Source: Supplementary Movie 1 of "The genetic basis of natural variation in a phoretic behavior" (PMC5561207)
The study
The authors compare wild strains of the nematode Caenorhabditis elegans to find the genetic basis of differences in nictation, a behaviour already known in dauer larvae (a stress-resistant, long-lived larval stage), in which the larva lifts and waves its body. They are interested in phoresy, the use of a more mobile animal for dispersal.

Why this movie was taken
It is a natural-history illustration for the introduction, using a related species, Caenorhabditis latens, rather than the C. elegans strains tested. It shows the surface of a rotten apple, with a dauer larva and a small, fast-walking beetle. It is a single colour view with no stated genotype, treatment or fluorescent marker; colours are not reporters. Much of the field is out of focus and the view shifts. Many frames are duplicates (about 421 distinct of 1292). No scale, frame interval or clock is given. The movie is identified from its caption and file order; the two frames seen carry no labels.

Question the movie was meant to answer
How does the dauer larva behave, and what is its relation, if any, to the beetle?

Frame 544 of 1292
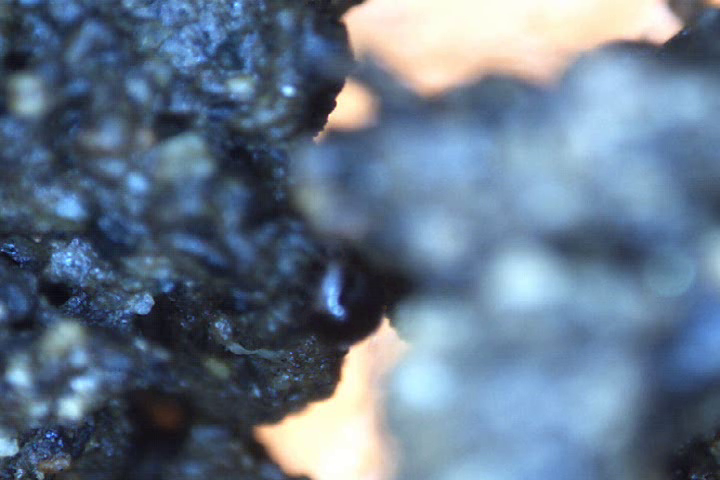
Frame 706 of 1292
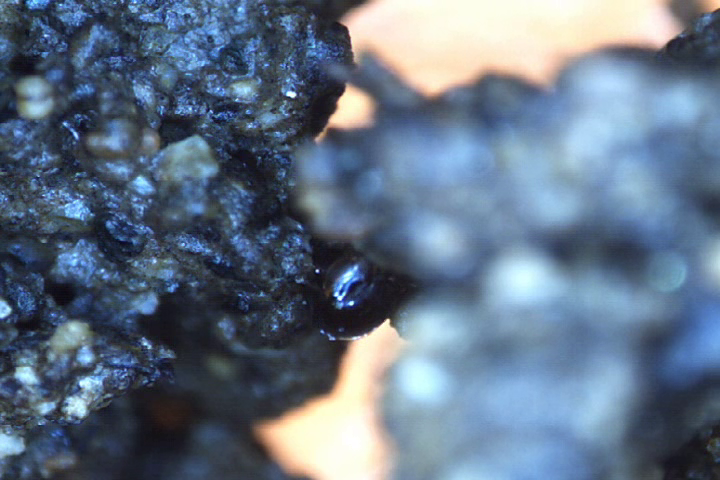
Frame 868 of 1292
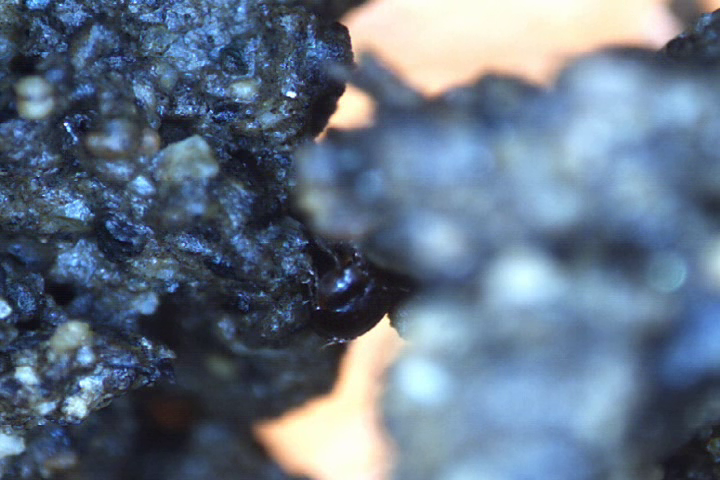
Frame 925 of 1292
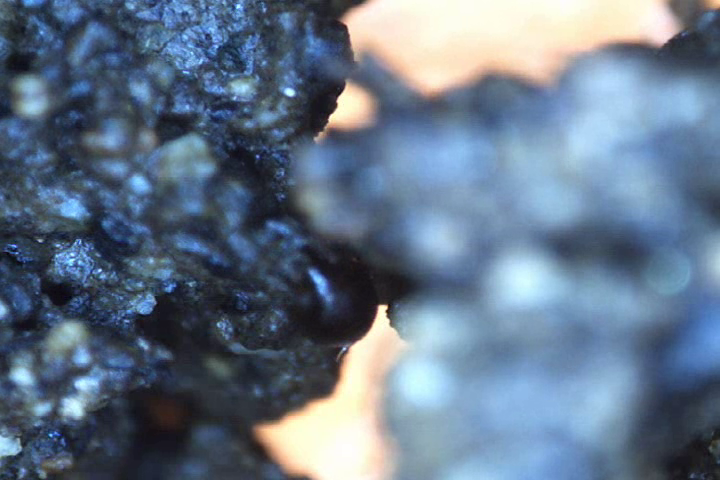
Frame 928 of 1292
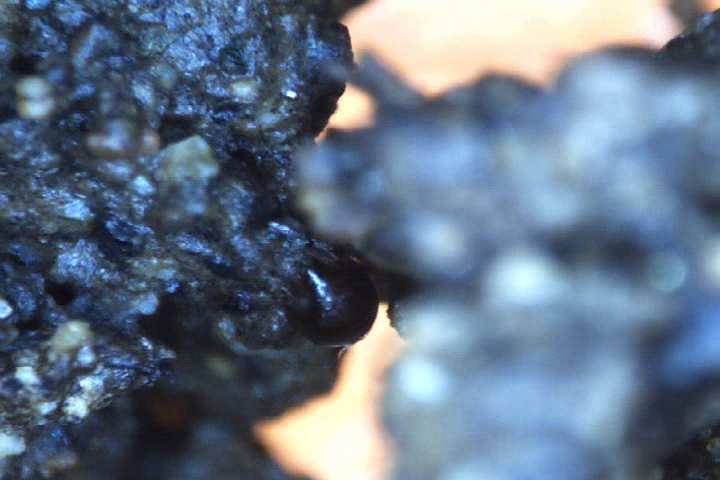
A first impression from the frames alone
The larva keeps waving after it has boarded a carrier, including while the carrier walks. Seen: a slender, jointless body hangs from the beetle at 553-590 and is hooked at 627. It lies along the rim around 664-738, projects at 848 and 885, stands out as a rod at 996, and reaches across the pale granule at 1069. It bends near the lamp reflections up to about 1126-1143. It moves with the beetle while its free part changes shape. Established: in C. elegans, nictation improves the chance of attaching to a passing animal, so it would be expected to stop after boarding. Inference: contact with the cuticle alone does not switch the behaviour off here. The larva may still be responding to a dry, raised surface, or may be ready to transfer to another animal or step off. The background does not explain waving aboard.

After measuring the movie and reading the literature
Hitchhiking worm keeps moving while riding a beetle
In one movie, a tiny worm larva clinging to a beetle repeatedly lifts and bends its free end while being carried, which is what the authors' own caption for this movie says it does.

Caenorhabditis dauer larvae wave their bodies in the air, usually explained as a way to catch a passing animal. The first reader noticed that here the larva is already on a beetle and still waving. The observation is real, for one larva in one movie, and the authors said it first.

What cannot be tested comes first. Boarding is never filmed, so 'keeps waving after it has boarded' joins a seen state to an inferred past. There is no unboarded comparison, clock, scale or humidity reading.

What is shown. A slender, jointless strand at the rim of the beetle's dome uncurls, hooks, straightens and lies flat at frames 616-673, and later forms an S-bend. By eye its free end projects in five episodes; only the first was measured. Its axis ranged from 108 to 178 degrees. Some of that goes with the beetle: the axis correlates with the position of the lamp reflections (r = 0.67, 19 frames), and rim marks show that the dome turned between 625 and 637. My first same-pose comparison, 625 with 670, therefore fails. A narrower one survives: from 655 to 670 the strand turns 22 degrees while the line joining rim marks turns about 1.5 degrees. One faint spot moved about 4 px in that interval, and the marks may not all be cuticle. From 985 to 1027 the beetle moves about 77 px over a scene that moves less than 2 px, and the strand goes along, changing by eye from rod to hook. A leg, bristle or fibre would not do this. Movie 2, a C. latens dauer waving from an apple tip, shows the same kind of strand with wider sweeps.

Limits. The strand is unresolved at 1039-1063, and a second thin line at 931-955 leaves room for another worm. It often lies on the rim, so crawling may be mixed with nictation.

Source and literature. The supplementary description is 'Dauer larva of C. latens nictating on the back of a fast-walking beetle'. The passages read do not ask why a rider would wave; Figures 1 and 3 show other experiments. Opened papers treat nictation as a way to attach. In contrast, C. apta dauers on sap beetles were largely motionless until prodded or wetted, though on chilled, dissected beetles.

Judgement. Waving aboard is confirmed and already in the source. That contact with a carrier need not stop movement is fair for this one ride. Dry surface, transfer and stepping off are untested. A useful test is waving time on live, still and dead beetles at controlled humidity, filmed from boarding onward.

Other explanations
1. Crawling, re-gripping or balancing rather than nictation. For: it often lies along the rim (673-691, 733-766). Against: it projects into air in 5 episodes. About 20%; the two may alternate. 
2. Passive bending from beetle rotation, wall contact or drag. For: strand axis correlates with reflection position (r = 0.67) and the dome turned between 625 and 637. Against: 22 deg turn at 655-670 with rim marks nearly still; S-bend at 781-793. About 10% as the main cause. 
3. Beetle leg, bristle or fibre. Against: no joint, S-bend, large shape changes, several places on the dome. Under 3%. 
4. Two or more larvae. For: double line at 931-955, gap at 1039-1063. About 25%; does not change the main reading. 
5. A worm rooted in the apple. Excluded for 985-1027, where it travels with the beetle over a still scene; unlikely for 616-661.

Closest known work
Nearest: PMC5561207 (opened, source), same observation in the movie caption; nothing is left as new except the unasked question of why a rider waves. 
PMC13138117 (opened, 2026): C. apta dauers on nitidulid beetles, 'largely motionless until prodded' or wetted, mostly in clusters in or near a cavity at the wing-case edge. Same kind of carrier, opposite state, but on chilled, dissected beetles; also cites C. latens with isopods. 
PMC4501285 (opened): cites C. remanei dauers staying up to 5 days on isopods when dry and leaving at once when damp; 41 beetles carried no C. elegans or C. remanei. 
PMC3414772 (opened): dauers wave at pointed structures; no waving on a carrier in the passages read. 
PMC10556881 (opened): nictation needed for transfer by flies, within seconds. 
PMC7319334, PMC4373675, PMC12639989 (opened): nictation as a way to attach. 
The WormBook chapter PMC4780885 was not readable and Baird 1999 was not opened; either could describe waving on isopods.

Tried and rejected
Withdrawn from the first draft: the claim that frames 625 and 670 show a 51 deg change at the same beetle pose. Lamp reflections match, but rim marks show that the dome had turned. Looked for boarding at frames 1-604: no transfer seen. Leg, bristle or fibre: rejected by S-bend and hook. The automatic tip position and the axis after 676 were not used, because the strand merges with the rim. A mark at about x = 382 px stays still throughout and may be foreground, so it was left out of the rotation estimate. No exact duplicates among kept frames, 19 near-duplicates, large jumps at about 214-232 and 1051-1156. Literature searches returned no paper evidently about waving on a carrier; they cover only titles and abstracts of open papers.

